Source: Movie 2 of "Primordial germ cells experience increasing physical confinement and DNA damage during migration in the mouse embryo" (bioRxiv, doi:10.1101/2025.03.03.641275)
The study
The authors image mouse PGCs, the precursors of sperm and eggs, from E7.5 to E9.5 in fixed embryos, live embryos and hindgut explants, to study how they move through different tissues and how their surroundings affect them.

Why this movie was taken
It is part of the description of how PGCs migrate. It shows a live E9.5 hindgut explant in culture, with no drug treatment mentioned; the legend places the PGC of interest in the hindgut endoderm. Sox2-eGFP marks PGCs; LifeAct-RFP reports F-actin. Left panel: merge, LifeAct-RFP green and Sox2-eGFP magenta. Middle: LifeAct-RFP alone, grey. Right: Sox2-eGFP alone, grey. The printed clock runs from 00:00 to 03:00 (hh:mm) over 73 frames, about 2.5 min apart if evenly spaced. Spinning disk confocal, denoised. Scale bar length is not stated for the movie.

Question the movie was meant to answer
How is F-actin distributed in a PGC over time, and how does this relate to the cell's shape and movement?

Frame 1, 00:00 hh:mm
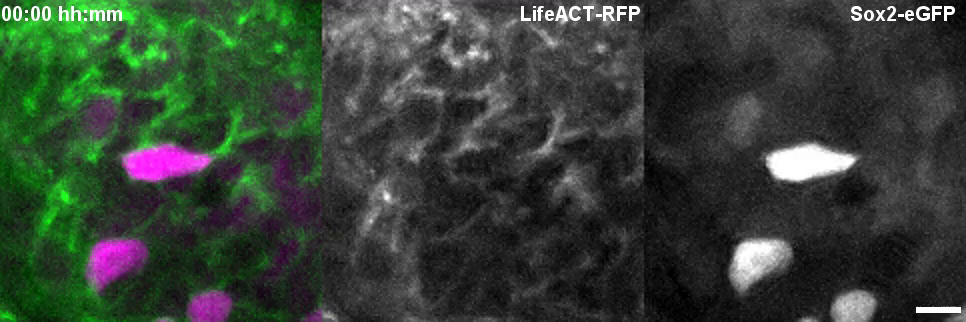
Primordial germ cells (PGCs) at E9.5 are travelling through the hindgut toward the future gonads. From other work, they leave the gut epithelium around this stage, guided and kept alive by somatic signals such as Kit ligand and CXCL12. To move, a PGC must squeeze between endodermal cells that are joined to one another, so its shape reflects both its own actin cortex and the space its neighbours leave. Actin can drive movement by polymerising against the front membrane, or by myosin contraction that pushes out blebs and retracts the rear. Following LifeAct-RFP alongside cell outline should help show where F-actin gathers as a PGC changes shape or advances.

At the start, the PGCs already differ in shape. The brightest is elongated and tapers to a point beside an F-actin-rich strand, a second is wedge-shaped with one narrow corner, and a third is rounder. The tapered tip could be a protrusion, a retracting tail or a squeezed end; a single frame cannot tell. F-actin is strongest in a mesh around the PGCs, probably mostly the cortices and junctions of somatic cells, while the PGC bodies are dim. Since neighbours also appear to carry LifeAct, signal at a shared border cannot yet be assigned to the PGC.

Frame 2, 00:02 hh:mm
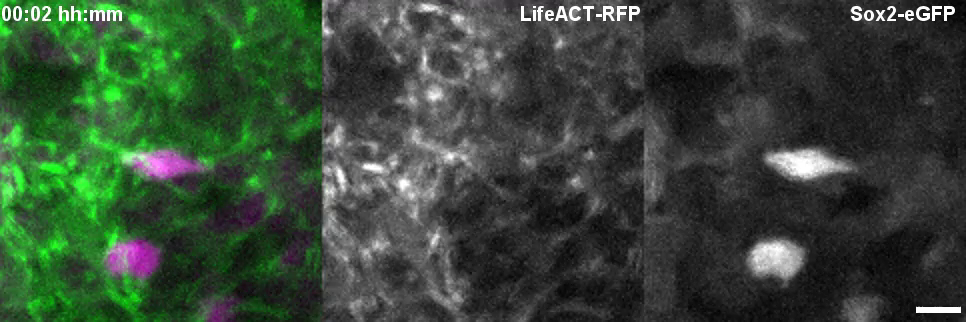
Over these two minutes, the tissue probably shifted through the focal plane, so most of the apparent remodelling cannot be credited to the PGCs. The somatic F-actin mesh is replaced almost everywhere by a different pattern of short bars and puncta, and all three PGCs dim together. Actin turns over in seconds to minutes, but that alone would be unlikely to redraw so many cell borders at once.

The elongated PGC stays roughly in place but now appears as a spindle, narrowed at both ends. F-actin overlaps its newly narrow end, opposite the original taper, and runs on into a strand beyond it. This could be the PGC's own cortex, in a protrusion or contracting tail, or a neighbour's border crossing the same optical section. The wedge-shaped PGC now looks rounder, with a small notch beside F-actin, perhaps an indentation by a neighbour. Neither PGC yet shows a clear direction of travel.

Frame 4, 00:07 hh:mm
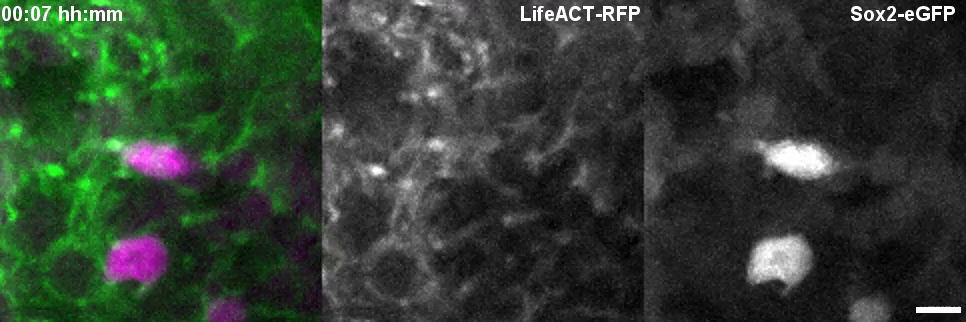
The elongated PGC now has F-actin concentrated at one end, and this actin looks more likely to be its own. The F-actin that overlapped its newly narrowed end first spreads across a blunter, two-pronged end by 00:05. By 00:07 it is a compact spot on a thin Sox2-eGFP-positive projection, with a smaller nub beside it. The association persists while the surrounding somatic pattern changes from bars and puncta to cell outlines, probably another focal shift, although a neighbour's border is not excluded. The opposite taper shortens and the body becomes a plumper oval, through retraction or a different optical section. The spot could mark actin polymerising in a protrusion or actomyosin contracting a tail; without clear displacement, front and rear remain undecided.

The rounder PGC's notch widens into a bay flanked by two short horns, so it outlives the change of focus. The bay has little F-actin, which suits a neighbour's body pressing in or the PGC extending around it.

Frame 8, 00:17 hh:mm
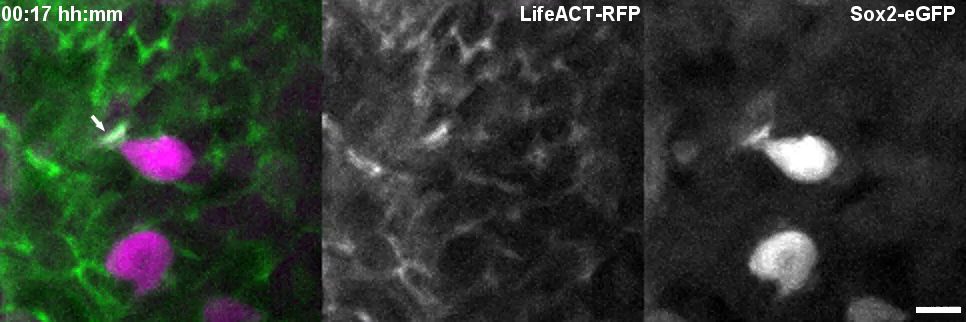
The elongated PGC now carries an F-actin-rich protrusion, which probably gives it a front, although its body has not yet advanced. From 00:07 to 00:15 the F-actin spot stays on the same tip. By 00:17 it has become a bar set across the end of a thin neck, reaching slightly farther from the body. Sox2-eGFP fills the same bar but not an equally bright somatic actin streak nearby, which argues against bleed-through and strengthens the case that this actin is the PGC's own.

A widened, actin-rich end suits polymerisation pushing the membrane outward better than a contracting tail. The body is now a teardrop, rounded at the opposite end. The somatic pattern also changes between 00:15 and 00:17, so a focal shift may have exposed some of this bar.

The rounder PGC lengthens one horn into a thin process by 00:15, with a small F-actin spot at its tip that could be its own. It looks shorter at 00:17, and the spot is gone, through retraction or that same shift.

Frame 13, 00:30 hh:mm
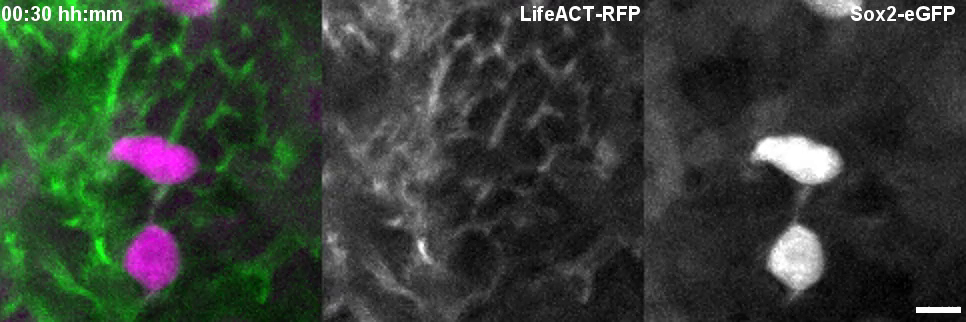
The elongated PGC appears to fill its actin-rich protrusion with cytoplasm and then lose the F-actin at its tip. The F-actin bar persists to 00:22. At 00:25 the thin neck thickens with Sox2-eGFP while F-actin remains at the far tip. By 00:27 this actin is a small spot, and by 00:30 it is barely detectable on a broad, blunt end. This order fits actin building a protrusion that body contents then enter, perhaps driven by cortical contraction, although a focal shift could contribute. The cell reaches its greatest length at about 00:25 and then shortens. The movie keeps this PGC centred, so travel shows as tissue sliding past it: measured against the somatic cells and the rounder PGC, its rear gains a little under a tenth of its length toward the filled front.

A thin Sox2-eGFP-positive process, faint at 00:20, spans the gap between the two PGCs by 00:30. In other work, migrating mouse PGCs link through long processes; here its owner and any true contact are unresolved. The rounder PGC's bay has closed, and the cell now tapers at both ends.

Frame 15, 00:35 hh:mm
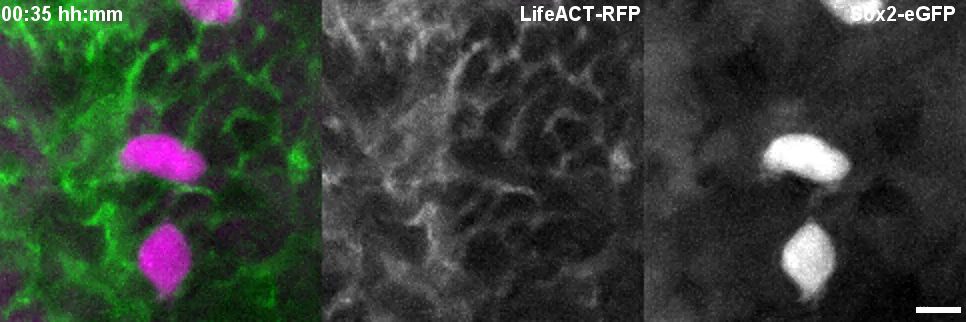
The elongated PGC is turning its former protrusion into part of a blunt, bean-shaped body while edging toward it. The once-narrow end keeps widening, with no strong F-actin cap returning, while overall cell length barely changes. This fits cytoplasm settling into space the protrusion opened. All three PGCs shift together between 00:32 and 00:35, mostly tissue drift, but the elongated PGC moves less than the rounder PGC and the somatic cells do. It therefore ends slightly farther toward its blunt front, by under a tenth of its length, a small gain that alone would be weak evidence of travel.

The process between the two PGCs fades to a faint, interrupted trace, leaving a short point on the rounder PGC. It could be retracting, thinning or leaving focus. That PGC sharpens into a diamond, its tapers roughly aligned with the process, as tension or squeezing between neighbours might produce. Its opposite tail lengthens at 00:32, then shortens. The F-actin arc near the fading process follows a dark somatic cell's outline, so it could be that neighbour's cortex rather than actin in the process.

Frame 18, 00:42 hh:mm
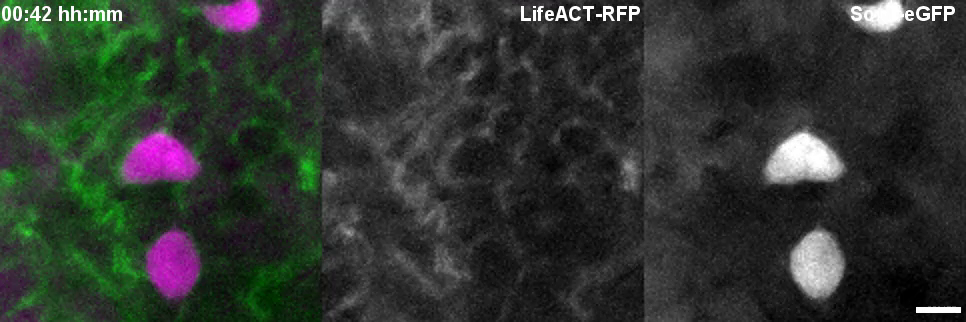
The rounder PGC loses the thin process reaching toward its neighbour and rounds up, which fits retraction and release of tension at its tip. By 00:37 the process is clear again, continuous with that PGC's pointed end and reaching close to the elongated PGC. It is therefore more likely the rounder PGC's own. It fades at 00:40 and is gone at 00:42, when both tapers smooth into an oval. A short F-actin bar meets the far end of the process at 00:37, shrinks to a spot at 00:40 and vanishes with it, so this actin could be in the process tip rather than a neighbour's border.

The elongated PGC draws in its rear and thickens into a dome, advancing toward the end that carried its actin-rich protrusion. Against the somatic cells and the rounder PGC, its rear gains roughly a sixth of the cell's length and its blunt front about half as much. This is the rear following a front that has already lost its F-actin. The concave side flattens, perhaps through cortical contraction or relief of pressure from a neighbour. Somatic outlines also blur at 00:42, so a focal shift may exaggerate the final shape changes in both cells.

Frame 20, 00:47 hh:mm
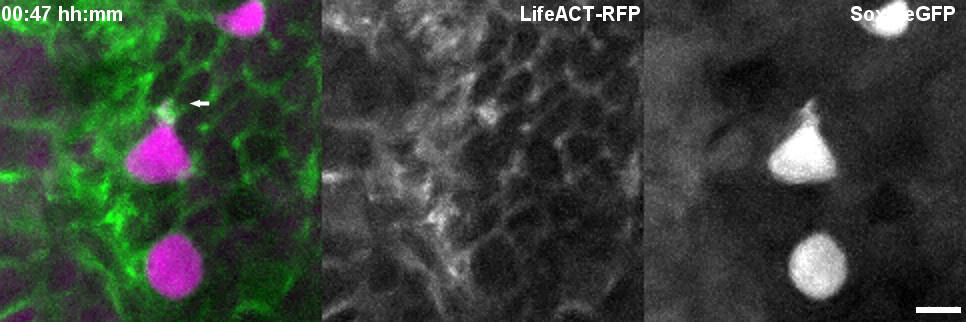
The domed PGC builds an F-actin-rich protrusion from the crest of its convex side, facing away from the rounder PGC. Since this apparently lies between the blunt ends left by its earlier reshaping, its front looks transient and able to re-form elsewhere.

By 00:45 a faint tuft holding both Sox2-eGFP and LifeAct-RFP stands on the crest. By 00:47 it is a pointed projection with stronger F-actin, brightest just behind the tip, at the arrow. The actin coincides with the projection, so it is probably the PGC's own. Polymerisation pushing the membrane is likely; a bleb usually starts actin-poor, but could regain cortex between frames.

The body narrows from dome to cone and loses its basal notch, while its base stays put: the cell is reshaping toward the protrusion, not yet travelling. A small F-actin patch at one basal corner could mark local contraction or a neighbour's border. Somatic outlines sharpen by 00:47, so refocusing may add to the brightening. The rounder PGC becomes nearly circular, without protrusions.

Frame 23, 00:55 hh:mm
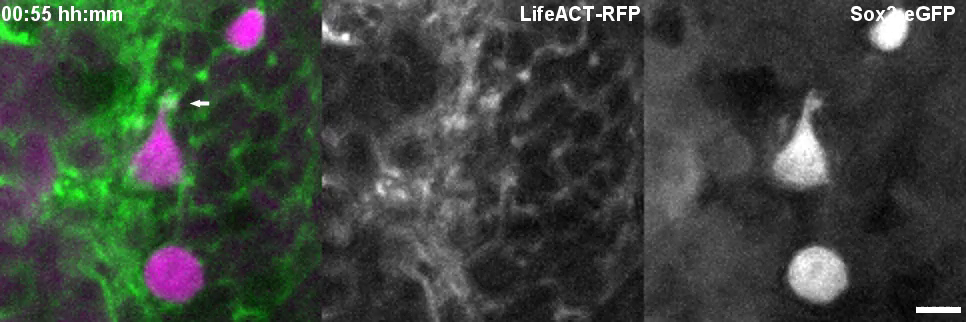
The domed PGC, now a cone, lengthens its protrusion behind an F-actin-rich tip and draws its body into a teardrop, so this front is growing. At 00:50 the actin forks, one arm along the projection and one toward the cell's shoulder. By 00:52 the projection is thinner and longer, with F-actin along it, and a faint Sox2-eGFP-positive flap beside it suggests a competing protrusion. By 00:55 the flap is fainter and F-actin is a compact knob on a longer neck, as though one protrusion is winning.

All three PGCs drift together; measured against the rounder PGC, the tip advances from 00:52, while the rear gains slightly only at 00:55. Somatic outlines change then, so true travel is unproven. The body narrows and small F-actin patches flank its base, which would suit rear contraction pushing cytoplasm forward, though these may be neighbours' borders. The rounder PGC stays round without protrusions, so nothing suggests it is migrating.

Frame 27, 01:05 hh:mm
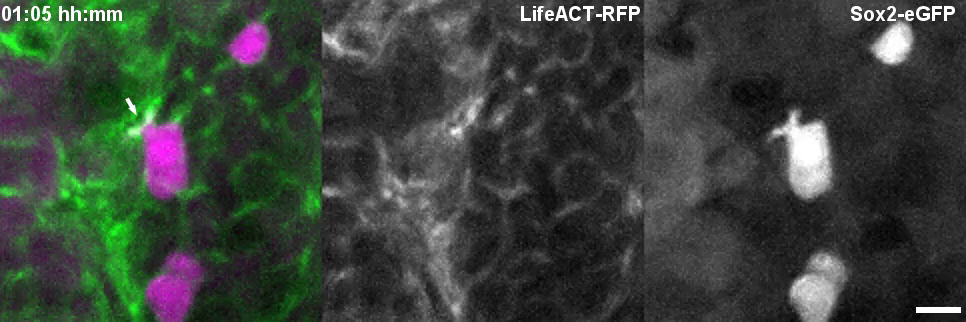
The domed PGC switches fronts. The flap I thought was losing becomes the active protrusion, so my suggestion at 00:55 that the knobbed neck was winning was wrong. At 00:57 the flap re-emerges beside a shortening, thickening neck. By 01:00 F-actin is concentrated in this side branch, which lengthens by 01:02 and splits into two thin, F-actin-rich prongs by 01:05. The old neck becomes a horn with only a weaker F-actin patch at or just beyond its tip, and merges into a broad, flat shoulder. Local polymerisation probably favours the new site while cytoplasm fills the old neck, as in the earlier protrusion.

The body changes from teardrop to block as its base narrows, which would suit rear contraction moving contents forward. The base makes no clear gain beyond shared drift, so over these ten minutes the PGC is reshaping its front rather than bringing up its rear.

The rounder PGC stays spherical until 01:02, then suddenly appears as two unequal lobes. This could be a large bleb, division after mitotic rounding, or another PGC entering focus.

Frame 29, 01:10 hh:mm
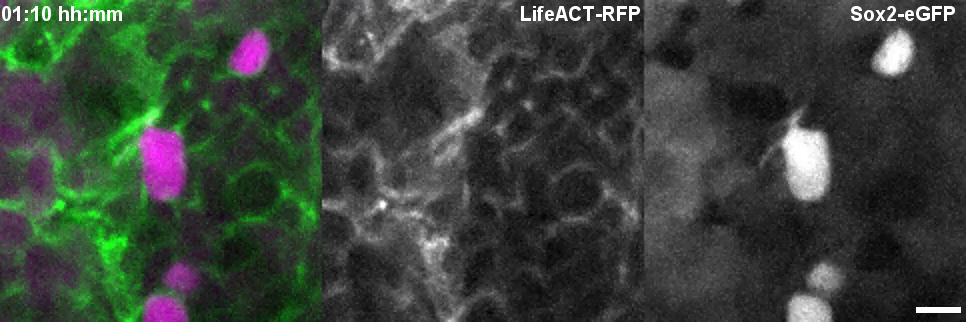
The elongated PGC keeps exploring from the same corner, stretching one of its two prongs into a long, thin process. Between 01:05 and 01:10 the stubby side prong slims and curves back along the cell's flank, while the other stays short and narrow. F-actin lies along the thin process, so filaments probably support it as it extends. A second, brighter actin streak meets the short prong but continues where Sox2-eGFP is absent; that part is probably a neighbour's border, so not all the actin gathered here belongs to the PGC.

The body shortens slightly. Its base lags behind the downward drift shared by nearby cells, mainly at 01:10, which would suit modest rear retraction, though a refocus could mimic it. No body contents visibly enter the new process.

The two lobes at the rounder PGC are separated by a gap by 01:07 and move farther apart. This weakens the bleb explanation; division, a shed fragment or a second PGC in focus remain possible.

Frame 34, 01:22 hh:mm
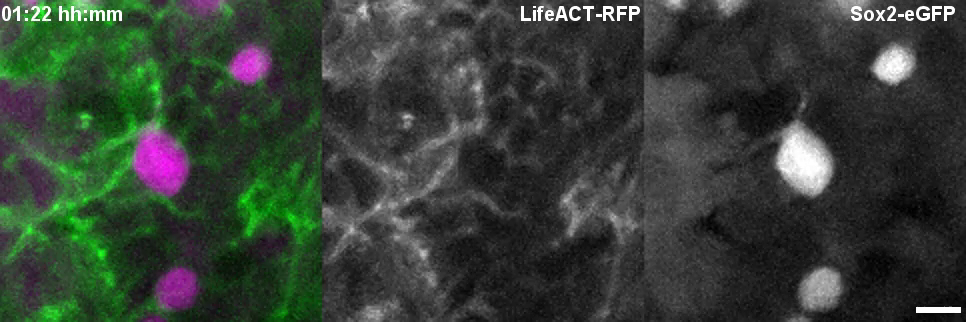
The elongated PGC is drawing its rear forward and advancing again, now toward the processes on its newer front. By 01:15 its base tapers and moves up while the body shortens and widens nearer the front, as rear contraction pushing contents forward would do. The cell then nearly holds position while the PGCs on either side and the somatic cells drift the opposite way, leaving its rear ahead by roughly a sixth of its length. Slight F-actin at the base from 01:17 suits contraction, but it joins a strand lacking Sox2-eGFP, probably a neighbour's border.

The PGC also changes which process it favours: the long side process fades by 01:12, while the short prong lengthens from 01:17 alongside F-actin. A faint side process reappears at 01:22, so it may have left focus rather than retracted.

The smaller lobe beside the rounder PGC enlarges into a full sphere as the larger one leaves view. This argues against a shed fragment and favours a separate PGC entering focus; division is not excluded.

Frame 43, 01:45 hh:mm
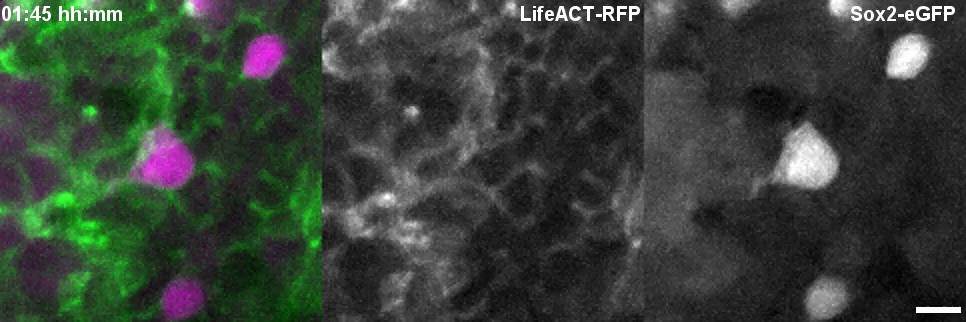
The elongated PGC adds a third process from its flank, beneath the side process on its shoulder, and pulls out a new corner toward it. At 01:27 a faint speck holding Sox2-eGFP lies beside the flank on an F-actin streak. By 01:32 a thin Sox2-eGFP-positive neck joins it to the body, so it is a process tip rather than a fragment. The neck fades again at 01:35, leaving the F-actin-associated spot at the arrow. The cell's corner sharpens toward it, and the neck is clear again by 01:45.

The older processes persist for a time. The shoulder process shortens to a stub by 01:32. The tip process is lost at 01:25 but returns at 01:27 as a thin thread along an actin strand, and recurs until 01:42, so it was leaving focus rather than retracting for good. The PGC therefore keeps several thin processes out at once.

The oval body becomes triangular, and from 01:37 F-actin overlaps a dimmer Sox2-eGFP margin between its two corners. This would suit actin-rich cortex spanning a thin edge, although an overlapping neighbour could look the same. The body does not clearly follow any process, so the advance seen at 01:22 has paused.

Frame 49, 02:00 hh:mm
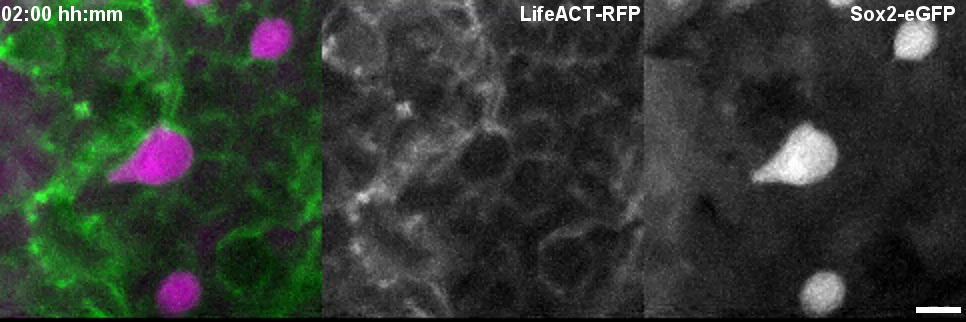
The elongated PGC fills its thin side process with cytoplasm, becoming a teardrop with a tapered cone. At 01:45 the process is a faint neck overlapping F-actin. It straightens and thickens from its base by 01:50, and from 01:55 Sox2-eGFP fills it almost to the tip while F-actin within it becomes hard to detect. This repeats the earlier order of actin-rich process first, body contents second.

The dimmer, F-actin-overlapped margin between the two corners narrows and fills in as well, while the upper corner sharpens at 01:52 to 01:55, then rounds. A small F-actin patch at that corner at 02:00 continues into a strand lacking Sox2-eGFP, so it is probably partly a neighbour's border.

The tip hardly extends and the rounded rear does not clearly follow, so the cell has polarised in shape without yet travelling. Contraction could be pushing contents into the process, but somatic outlines also change, so refocusing may contribute.

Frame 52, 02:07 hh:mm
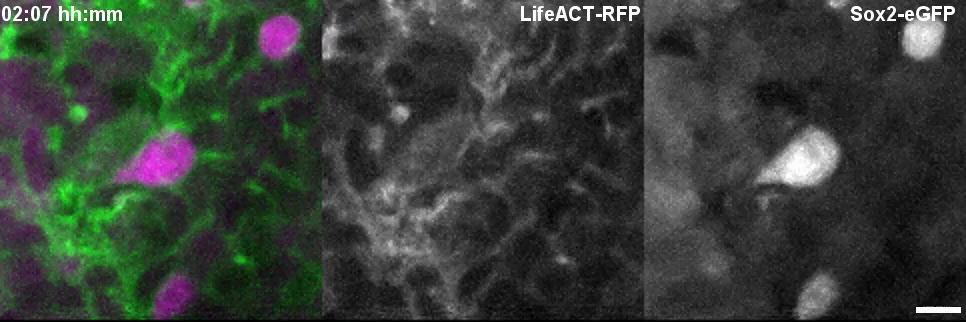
The elongated PGC probably has a new F-actin-associated process beneath its cytoplasm-filled cone, so it is still exploring from this side rather than following the cone forward. At 02:05 a faint Sox2-eGFP-positive sliver appears just below the tip, along an F-actin arc, and by 02:07 it is a clearer curved process with a short side branch. Brighter actin farther along the same arc lacks Sox2-eGFP, which argues against bleed-through and suggests that the rest belongs to neighbours. A dark gap separates much of the process from the cone, so its root is unresolved; it may curl around a somatic cell.

The cone tip stays tapered without gaining ground and the body holds position. The upper corner sharpens beside F-actin at 02:02, then dims and blunts, perhaps retracting.

Somatic outlines give way to short bars from 02:02, so refocusing could have revealed an existing process. It could also explain why the lower PGC dims and changes from round to a slanted oval.

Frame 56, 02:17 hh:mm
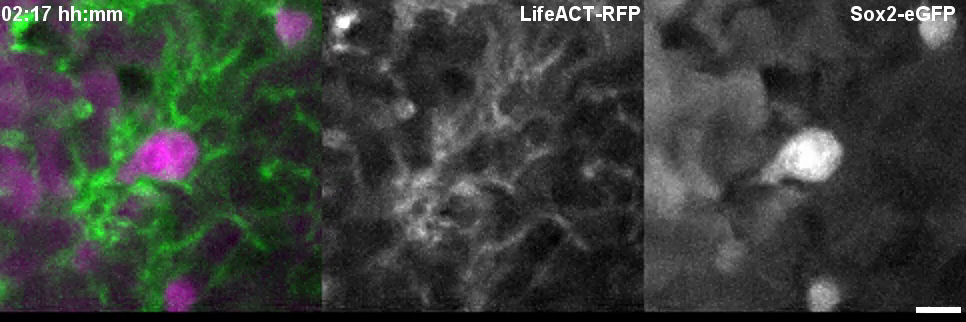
The elongated PGC compacts the curved process beneath its cone and blunts the cone, while its body edges in the cone's direction. The process is a thin arc at 02:07, loses its side branch and becomes a short bar by 02:10, then a compact F-actin-rich spot holding faint Sox2-eGFP at 02:12. By 02:17 F-actin lies along the cell's underside beside a broad, faint Sox2-eGFP patch, part of which may be a weakly fluorescent somatic cell. Actin gathering as the process shortens would suit actomyosin pulling it in, whereas earlier F-actin accompanied extension; so enriched actin alone does not tell whether a process is growing or retracting.

The cone tip thins, hooks slightly at 02:12, then shortens modestly into a blunter neck on a rounder body. Measured against the surrounding tissue, the rear gains about a tenth of the cell's length, mostly after 02:12. The dense F-actin mesh around the tip lacks matching Sox2-eGFP, so most of it is probably somatic, perhaps cell borders the PGC is probing. Somatic outlines keep changing, and the lower PGC shrinks to a small circle, so a focal shift may explain part of this apparent retraction.

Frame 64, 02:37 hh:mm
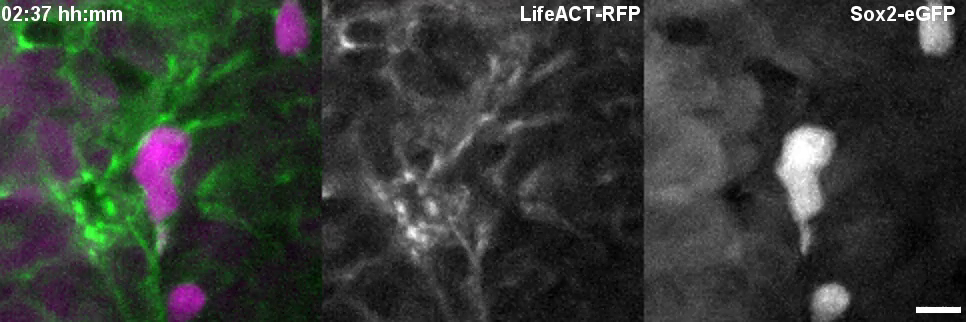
The elongated PGC replaces its blunted cone with a new front on its underside and pours much of its body into it, the clearest transfer of contents so far. A nub joins the underside at 02:22, where the actin-associated patch lay, and by 02:25 a thin, Sox2-eGFP-poor process emerges there as the cone blunts. This process lengthens quickly to 02:27, with F-actin along its outer part (arrow), then more slowly to a pointed, actin-associated tip at 02:30. Sox2-eGFP then fills it, and by 02:37 it is a broad lobe with little internal F-actin, bearing a fresh thin process alongside actin.

The original body narrows as the lobe swells, as cortical contraction pushing cytoplasm forward would do. The waist between them could be a squeeze between neighbours. The tip gains on the lower PGC, but the rear has not followed, so the cell is elongating rather than fully translocating.

The F-actin strand continues beyond the tip without Sox2-eGFP, so part is probably somatic.

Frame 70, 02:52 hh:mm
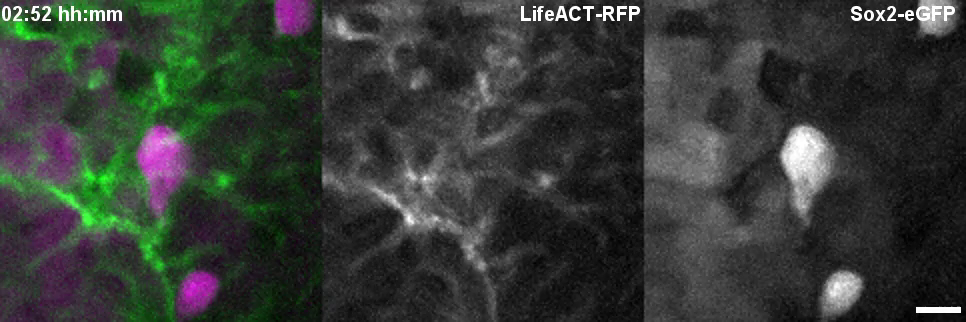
The elongated PGC absorbs the new lobe into its body and its rear starts to follow, while the thin process ahead is lost. From 02:40 the waist widens and the two-lobed cell merges into one mass, which suits release of a squeeze or cytoplasm redistributing. The process meanwhile thins and lengthens slightly to 02:45, with F-actin along it and a brief side spur at 02:42. Its neck fades, leaving an apparently isolated sliver at 02:47, and by 02:50 it is gone. Retraction, breakage or leaving focus could explain this; a long somatic F-actin cable appears at the same time, favouring some focal shift.

By 02:52 the body is a teardrop with a blunt, actin-poor taper. F-actin overlaps its rounded rear from 02:47, as rear contraction would predict, but the signal continues into a strand lacking Sox2-eGFP, so a neighbour may contribute. Measured against both the lower PGC and the somatic cells, the rear gains about a tenth of the cell's length, while the leading reach has shortened.

